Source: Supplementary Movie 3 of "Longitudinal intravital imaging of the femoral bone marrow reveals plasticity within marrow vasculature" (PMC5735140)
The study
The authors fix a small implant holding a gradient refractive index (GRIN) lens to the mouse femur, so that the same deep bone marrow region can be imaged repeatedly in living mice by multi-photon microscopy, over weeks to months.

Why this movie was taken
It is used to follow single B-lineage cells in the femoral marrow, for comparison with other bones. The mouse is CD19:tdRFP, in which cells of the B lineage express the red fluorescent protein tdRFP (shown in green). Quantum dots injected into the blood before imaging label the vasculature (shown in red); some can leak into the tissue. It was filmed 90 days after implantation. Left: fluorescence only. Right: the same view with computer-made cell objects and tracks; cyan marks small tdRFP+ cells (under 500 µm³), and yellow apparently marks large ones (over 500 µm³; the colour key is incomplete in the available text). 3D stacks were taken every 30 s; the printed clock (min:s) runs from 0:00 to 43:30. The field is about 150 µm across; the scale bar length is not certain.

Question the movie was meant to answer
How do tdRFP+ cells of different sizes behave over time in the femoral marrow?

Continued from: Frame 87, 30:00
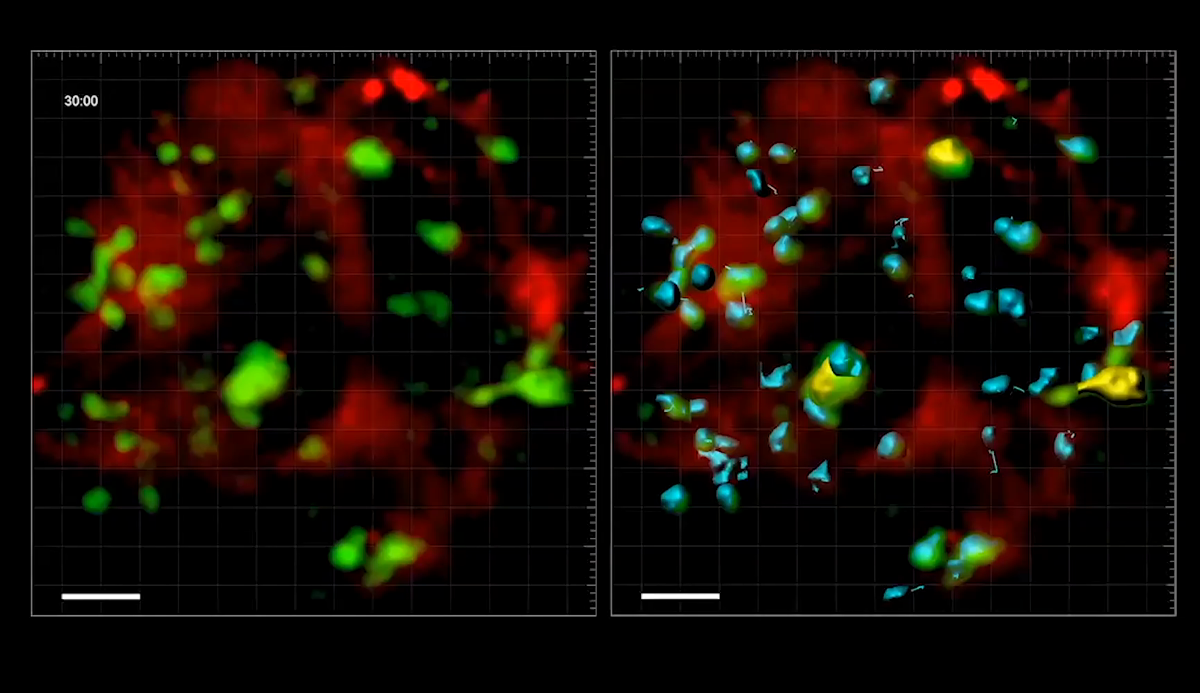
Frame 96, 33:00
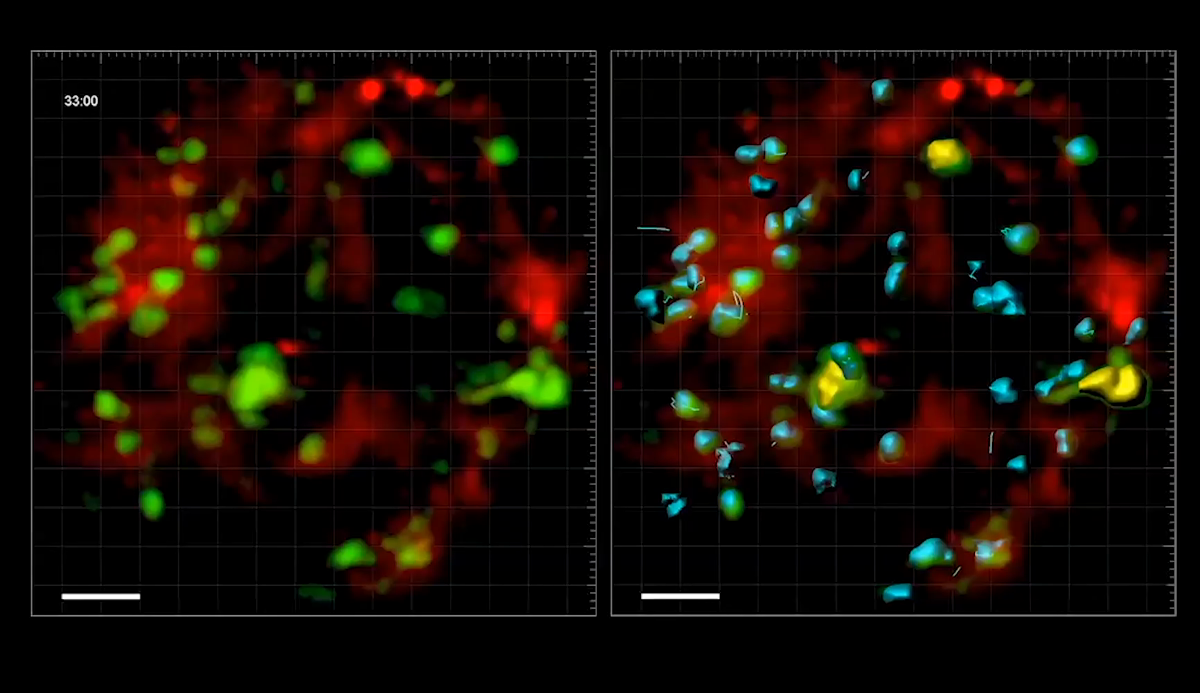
The small tdRFP+ cells by the upper vessel again make and break contact within minutes. A bright body and the cell just below it fuse into one larger profile by 30:30, which stretches by 32:00 and separates into two rounded cells by 32:30, about 12 µm apart at 33:00. The lower cell's track loops up and back, fitting a brief approach and withdrawal, though overlap in depth could also draw that loop. The adjacent chain breaks into individual cells, again suggesting weak adhesion rather than a stable aggregate.

Beside the lower vessel, the round bright cell elongates by 32:30 with little travel, probably repolarising. Its neighbour dims as vessel label strengthens there, so depth shift is likelier than departure. In the marrow interior, a separated pair closes up by 32:00.

All three large sites stay anchored. At the irregular one, the chain of small cells toward the vessel loosens and a faint body appears beside the persistent extension: its neighbours change while the core remains.

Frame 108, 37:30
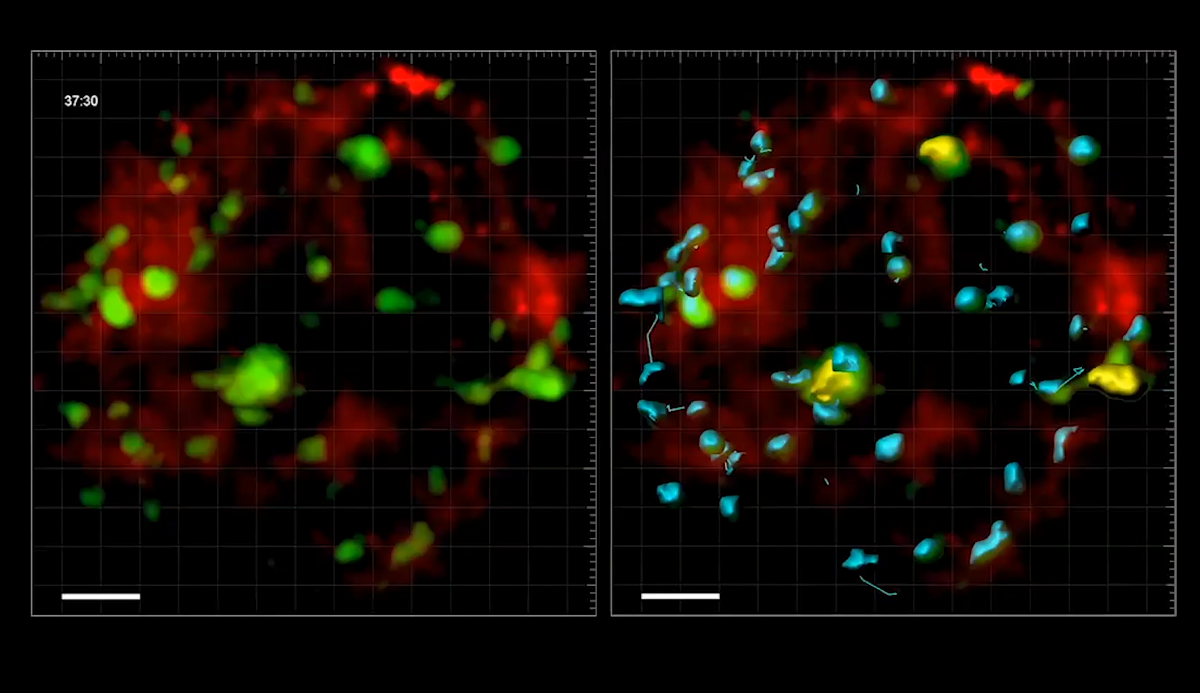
The small tdRFP+ cells by the upper vessel complete another cycle of contact and separation. They press into a continuous chain by 34:30–35:00, then resolve by 37:30 into two bright, compact bodies about 13 µm apart. The lower one now lies roughly 8 µm farther from the vessel's centre. This fits crawling through a crowded niche with brief, weak adhesions, though cell identity is uncertain while the profiles overlap.

Beside the lower vessel, the dimmer cell extends toward its partner by 34:30 and touches or overlaps it at 35:00. It then withdraws and ends as a smooth rod, while the partner dims in place, more likely a depth shift than death or departure. In the marrow interior, two faint, elongated profiles become compact with little travel, as in a pause. The new long tracks are weak evidence for migration, since their ends have almost no visible tdRFP.

All three large sites stay anchored. A small body beside the central one forms a tapered projection by 37:30, while the irregular site's extension persists but looks thinner as its neighbour fades.

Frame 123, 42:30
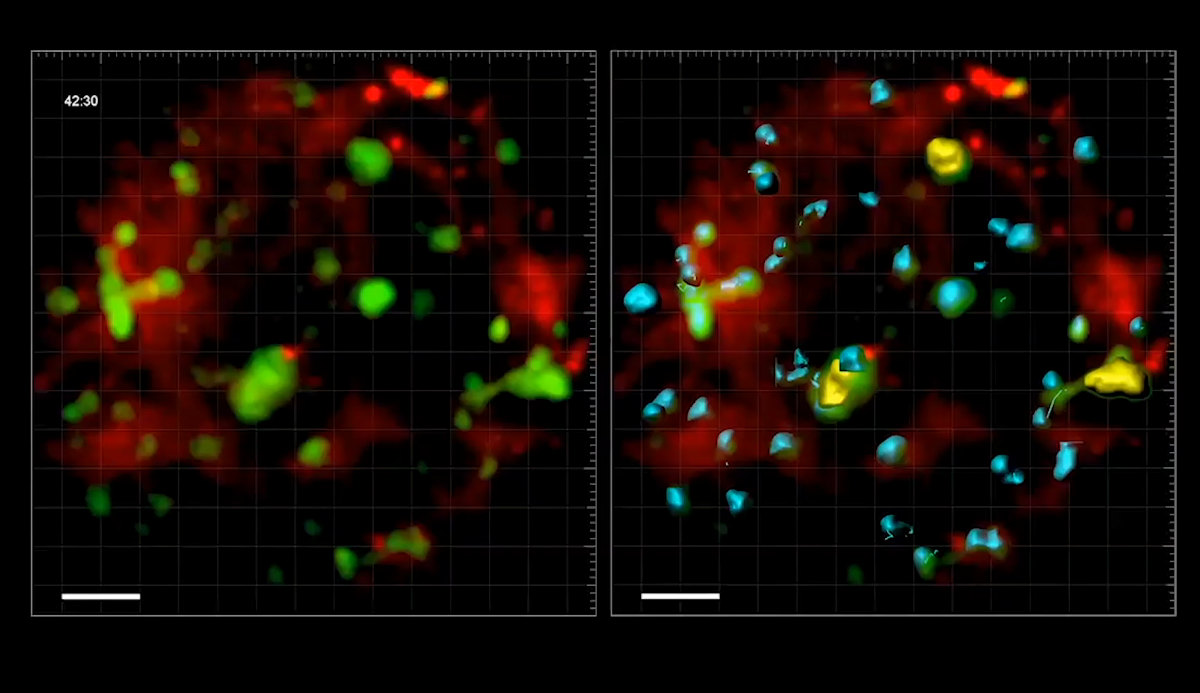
The small tdRFP+ cells by the upper vessel re-form contact after their latest separation. The round body holds its shape until 39:30, then becomes irregular and bridges toward its partner by 42:00–42:30. The partner lengthens along the group, and an outer member rounds up apart from it. This fits protrusion and renewed weak adhesion, though quantum-dot signal overlaps the bridge, so stacking in depth could contribute.

In the marrow interior, a flattened cell becomes bright and round by 41:00 while shifting only about 5 µm, and its outline nearly doubles by 42:30. Growth of the outline argues against simple contraction: the cell may be rising into the volume, or rounding and swelling as cells do before division, though none is seen. Beside the lower vessel, the smooth rod becomes lobed, so it may have been two overlapping cells.

All three large sites stay anchored. A bright quantum-dot spot is again at the edge of the central site from 41:00, where it came and went earlier, most clearly between 24:00 and 33:00; similar spots strengthen near the other two. These might be phagocytes taking up label, trapped aggregates or small vessel segments, but their identity is unresolved. The irregular site's extension is bright again, while a small body lies just off its tip.

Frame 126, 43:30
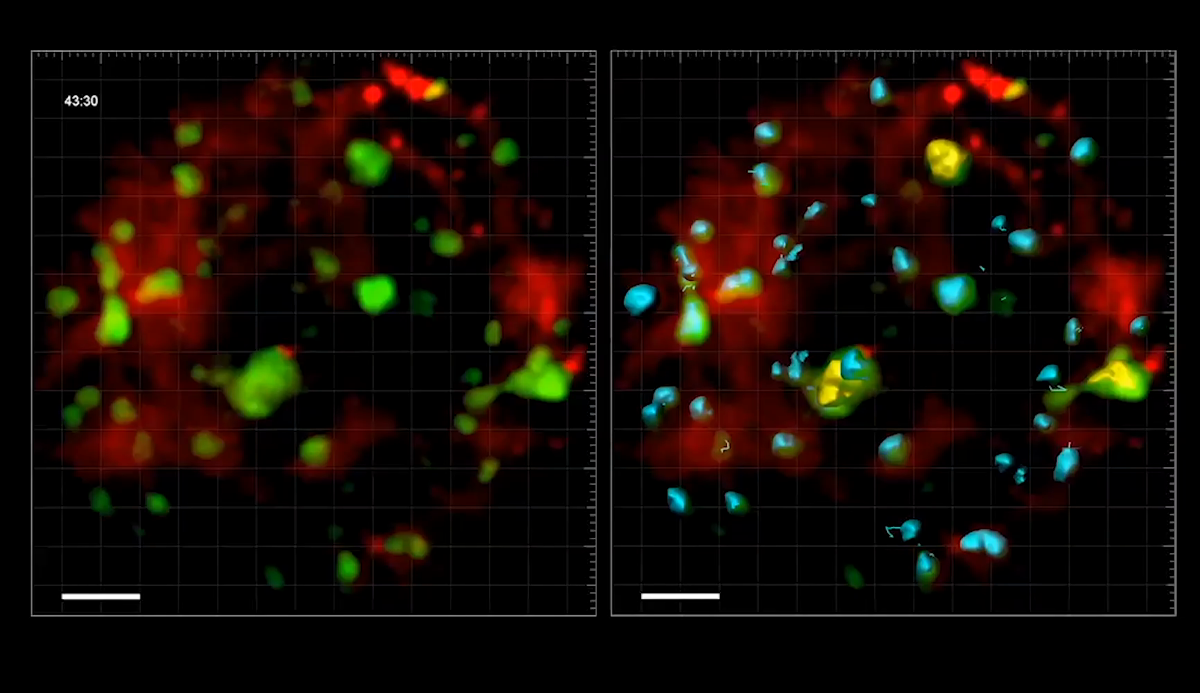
The small tdRFP+ cells by the upper vessel let go of each other once more. The bridge seen at 42:30 thins by 43:00 and is gone at 43:30, leaving the partner as a short wedge pointing back toward the group. The bright lower cell draws into a pear shape, its narrow neck still facing the upper members. Both shapes fit retraction from a weak contact, though separation in depth remains possible. In the marrow interior, the bright round cell becomes angular without travelling, perhaps starting to repolarise; its outline now nearly matches the compact large cell's, although it is still classed as small.

The large sites stay anchored to the end, as does the irregular site's extension. The central one looks rounder, with small bodies still beside it.

Over 43.5 minutes, many small cells crawl in bouts and swap partners while others barely move, and the large sites hold position. About a quarter to a third fewer tdRFP+ bodies are visible than at the start, but the signal also dims across the field, so this does not measure emigration. The compact cell best fits a resident plasma cell; the other two may include clustered neighbours, so size alone cannot establish cell type or cause of immobility.

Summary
B-lineage cells in the femoral marrow share a niche around quantum-dot-labelled vessels, probably sinusoids, where crawling cells mix with cells that stay put. Many small tdRFP+ cells moved in bouts. One covered about 20 µm along the upper vessel between 10:30 and 13:30; another peeled off a vessel strand at 13:00, paused, elongated and moved about 17 µm between 14:30 and 16:30, as expected of actin-driven crawling. Beside the upper vessel, small cells gathered and separated repeatedly: compact at 18:00, separate by 21:30, packed at 24:30–26:30, loosened by 30:00, chained at 34:30–35:00 and apart again by 43:30. This fits weak, reversible adhesion, although overlap in depth contributes. Near the lower vessel, a pair shortened by 23:30 and lengthened again by 25:00.

All three large sites stayed in place for 43.5 minutes while small neighbours came and went; the compact cell crept only about 4 µm relative to nearby vessels, mostly before 18:00. It is probably a resident plasma cell held by adhesion; the other two may include attached neighbours. No division or passage into blood was visible.

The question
The movie answers it partly. The large tdRFP+ objects stayed anchored throughout (compare 0:00, 9:30, 23:30, 33:00 and 43:30), with their biggest jump, at 23:30, shared by the vessels. In the tibia of the same reporter strain, about 62% of large cells formed a slow group at about 0.2 µm/min and the rest were faster (PMC11466647); the compact cell's creep fits the slow group. In this paper's day-60 femoral movie, at least one large cell moved, so large size favours immobility without guaranteeing it. The small cells were mixed: many crawled, paused, changed shape and swapped neighbours (13:30, 18:00, 21:30–30:00), while others barely moved. Of the tdRFP+ bodies that could be followed for five minutes or more, about half never moved 4 µm within 4.5 minutes. Small size therefore permits motility but does not predict it.

Only three large sites were seen, in one field, and two may be clusters. Cells entering or leaving the imaged depth, tracks jumping between faint objects, and tdRFP signal fading by about a quarter make speeds and numbers uncertain. The size class is not fixed either: a cell classed as small nearly doubled in outline between 39:00 and 43:00. Other work supports calling most large cells plasma cells, but no stage marker shows it here.

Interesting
First, some small cells appear as settled as the large ones. One beside the central vessel patch is present in every frame and stays within several micrometres. It could be a retained precursor or small plasma cell. Its persistence is fairly certain, its identity not; CD138 and IgM labelling, or blocking VLA-4 or CXCR4, would test this.

Second, small cells repeatedly cluster and separate beside the upper vessel. They may share an adhesive or chemokine-rich site, or merely be crowded. I am moderately sure that contacts are reversible; higher-resolution 3D imaging with stromal CXCL12 and VCAM-1 reporters, plus integrin blockade, could separate these possibilities.

Third, the irregular large site keeps a long extension for 43.5 minutes while its body stays anchored and, from about 10:30 to 21:30, carries a second, broad lobe that is later lost. The extension could be a stable process gripping stroma, or a wedged neighbour; the lobe could be the cell's own bulge or a visitor. I am confident of both shapes but unsure that they belong to one cell; sparse multicolour membrane labelling would show this.

